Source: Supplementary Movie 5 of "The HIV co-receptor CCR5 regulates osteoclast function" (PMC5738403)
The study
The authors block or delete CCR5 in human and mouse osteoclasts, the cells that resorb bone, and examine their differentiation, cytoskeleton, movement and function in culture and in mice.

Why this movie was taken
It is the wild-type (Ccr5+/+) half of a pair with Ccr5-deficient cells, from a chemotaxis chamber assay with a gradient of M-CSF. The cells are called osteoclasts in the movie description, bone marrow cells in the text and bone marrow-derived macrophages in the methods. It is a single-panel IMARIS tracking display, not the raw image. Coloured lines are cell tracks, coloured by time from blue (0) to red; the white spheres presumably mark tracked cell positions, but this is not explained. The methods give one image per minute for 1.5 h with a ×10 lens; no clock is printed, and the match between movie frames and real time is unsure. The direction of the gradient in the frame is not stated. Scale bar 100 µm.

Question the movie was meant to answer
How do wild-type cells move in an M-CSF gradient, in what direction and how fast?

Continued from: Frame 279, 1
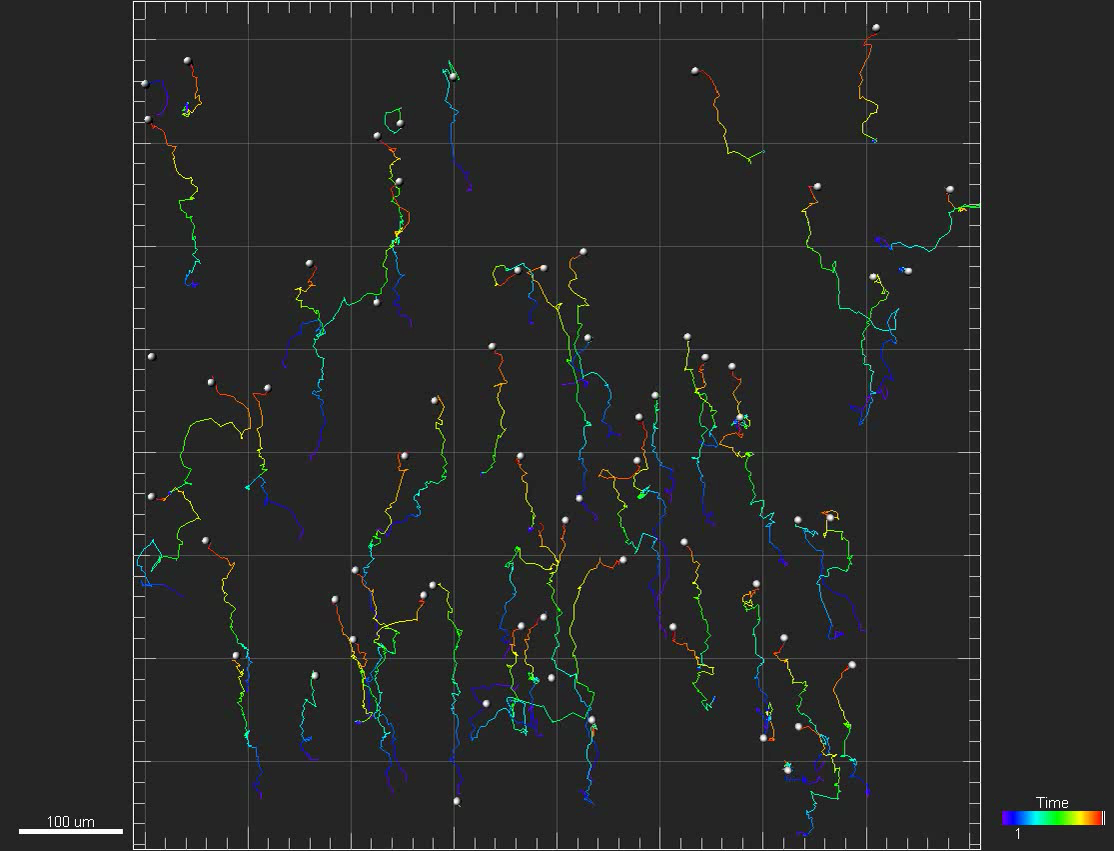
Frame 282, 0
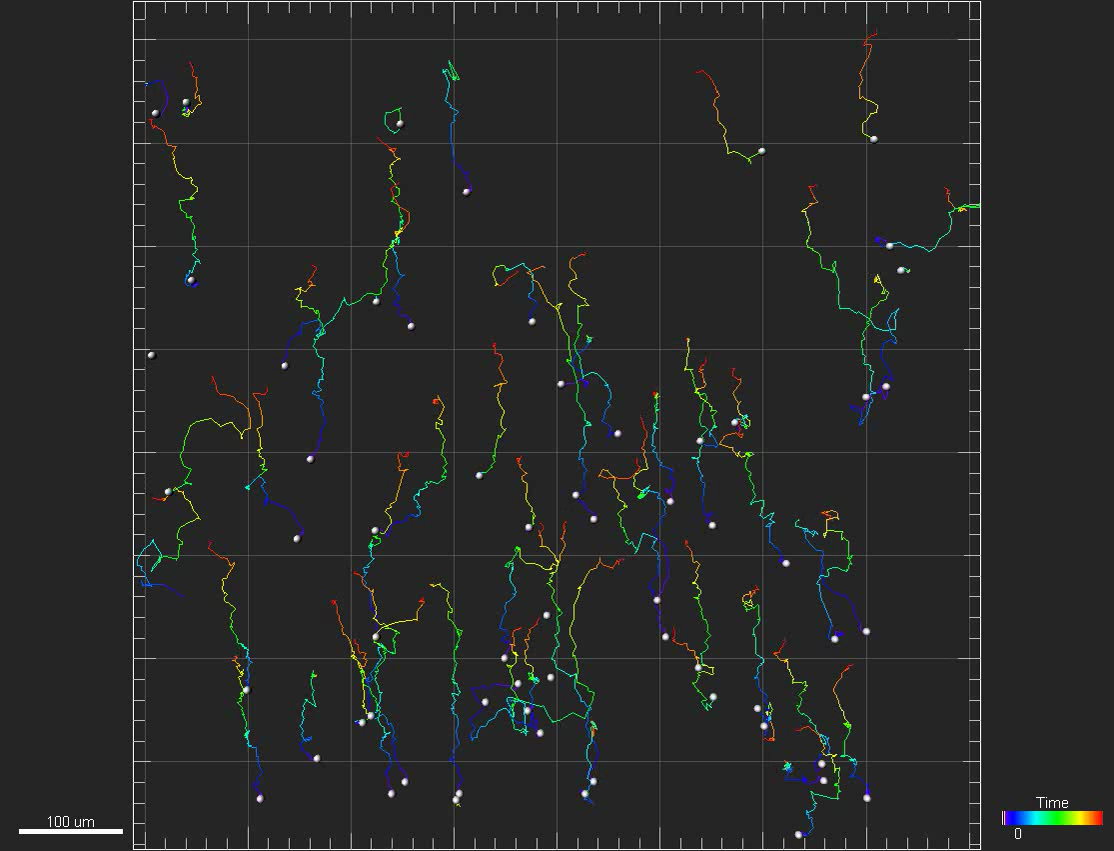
The wild-type cells have not crawled back in a group. The time marker has returned to zero and the recording is restarting, so this apparent mass retreat is not biology. The restart shows the true beginning, two minutes before the movie's first frame. Setting the endpoints beside these starting points shows what persistent polarity achieved: the best-steered cells ended roughly 190–255 µm along the shared axis, or about 1.9–2.6 µm/min over about 99 minutes. This fits fluctuating protrusion with a lasting directional bias, probably from M-CSF.

Non-movers fall into two kinds. Several cells start and end within a few micrometres of the same place, so they may be firmly attached, unpolarised or non-viable. Others wait at the start of mid-to-late tracks yet finish 100–125 µm away along the axis, so they were viable and left late. Such mixed timing still argues against uniform flow.

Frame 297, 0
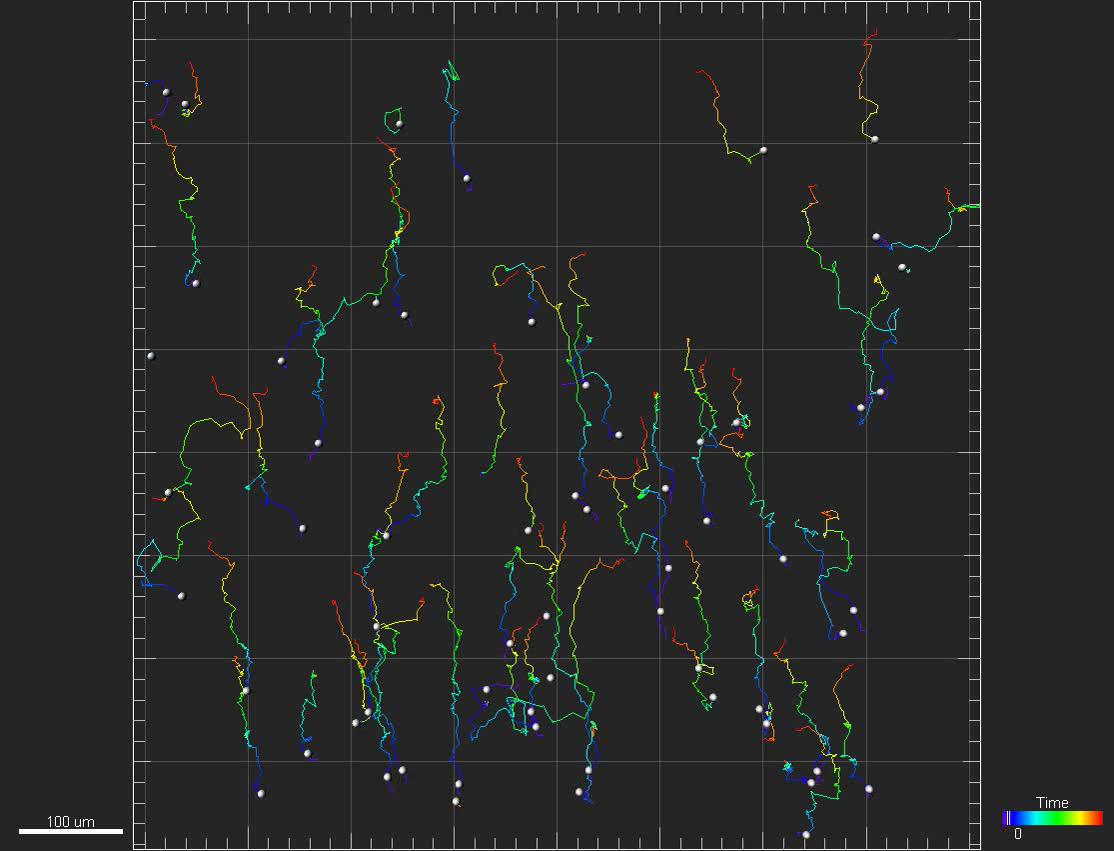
The recording is replaying the same wild-type cells, so this adds no independent evidence apart from two opening minutes that the first pass skipped. Some cells advance without a visible polarising delay: the two central-group neighbours in file gain about 33 and 25 µm, the leader in uneven steps of 3–12 µm per minute and the follower more evenly. At one image per minute, 5 minutes passed, or roughly 5–7 µm/min. Their actin fronts were probably set before imaging began, so any delay in alignment applies only to the slower starters.

Most other cells gain 5–20 µm, but two run almost perpendicular to the axis: one in the basal cluster about 30 µm, and one in the upper central group about 25 µm, mostly early, before it nearly stops. Early protrusion can therefore be strong yet not aligned with the M-CSF bias.

The late departers barely shift beside these runners, which again fits varied readiness rather than flow. One such position vanishes, but its onward route shows forward movement later, favouring a tracking gap over loss of the cell.

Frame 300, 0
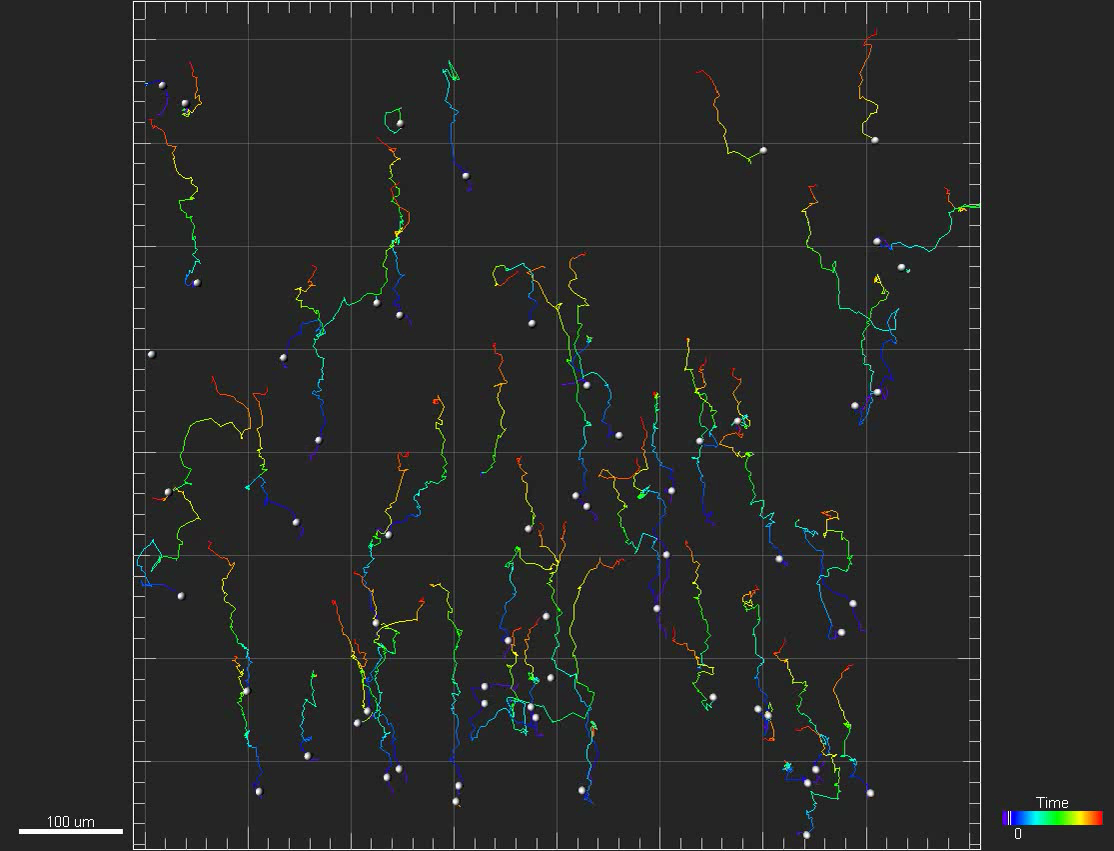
The wild-type cells take one short step in the replay, and uneven stepping outweighs the shared bias. Most shift less than about 5 µm, close to tracking jitter. The leader of the two central-group cells in file jumps about 14 µm along the axis while its follower gains only about 5 µm, so their spacing widens from about 43 to 55 µm. The leader's adhesive rear probably released abruptly while its front held traction, though a tracking jump is possible.

A few others advance 7–10 µm along or obliquely to the axis, and two near neighbours in the basal cluster gain 5–9 µm. Another central-group cell steps about 6 µm sideways, so brief protrusions still compete with the M-CSF-biased front.

Late departers mostly hold still. Three positions vanish and one appears beside a basal-cluster cell, probably through tracking gaps rather than fusion, loss or division.

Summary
Macrophage-lineage cells crawl by extending actin-rich fronts and releasing adhesions behind. In other work, M-CSF drives this through CSF1R and PI3K (PMC3296313). Here only tracked positions are visible, so signalling and adhesion are inferred. The run has 100 steps and the clock turns from 0 to 1 at step 60, which fits hours and one image per minute: about 99 minutes in all. The first frame is already minute 2.

From the start, some wild-type cells advanced along one shared axis while about 24 held still. By about 25 minutes roughly a fifth of tracked cells had gained 50–100 µm, and the first waiting cells had left. By about 61 minutes nearly half of the waiting cells had left, while a few early runners had stopped. More left up to about 70–80 minutes, and about a third never did. By about 83 minutes the most persistent cells had travelled roughly 190–230 µm. Speed fluctuated throughout, and cells veered, reversed and often recovered the axis. Most apparent mergers separated again, a few late ones stayed unresolved, and none showed fusion. The final return to the starting positions is a replay, not cell retreat.

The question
Wild-type cells move mainly toward the upper edge of the field, with frequent sideways detours. The median cell nets about 1.2–1.3 µm/min and the best-steered about 1.9–2.6; path speed is near 3 µm/min including tracking jitter, with surges to about 8. This is faster than the 0.7 µm/min reported for marrow macrophages in uniform M-CSF (PMC3562318).

The movie answers the question partly. Shared bias and approximate speed are clear, and cells fixed to within about 1 µm exclude stage drift. Chemotaxis up M-CSF is likely, but the gradient is unmarked and there is no uniform-M-CSF control. Sideways and opposed movements argue against flow alone. In the deficient half of the pair, path speed is similar (about 2.8 µm/min) but net speed is lower (median 0.9 against 1.3), hinting that CCR5 helps steering more than speed. This rests on one field each.

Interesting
Cells switch between crawling and arrest. Some wait 43–70 minutes, then travel about 70–125 µm; others run 80 µm or more, then hold from about 63 to 83 minutes. This could reflect changing adhesion, polarity or CSF1R sensitivity. I am fairly sure of the switching, unsure of the cause. Actin and paxillin reporters with a viability dye would test it.

Speed and steering separate. Cells can run 35–40 µm nearly perpendicular to the axis, then turn onto it. M-CSF may bias a front that is largely self-sustaining. Confidence is moderate; reversing the gradient, or partly inhibiting PI3K, while imaging actin would test it.

Several sideways runs end beside near-still neighbours, and at least two of these cells then turn onto the axis within minutes. Cells may attract or repolarise one another, or investigate dying cells, but chance meetings are possible. Confidence is low. Comparing tracks with randomised neighbour positions, then imaging membrane and death markers, would help.

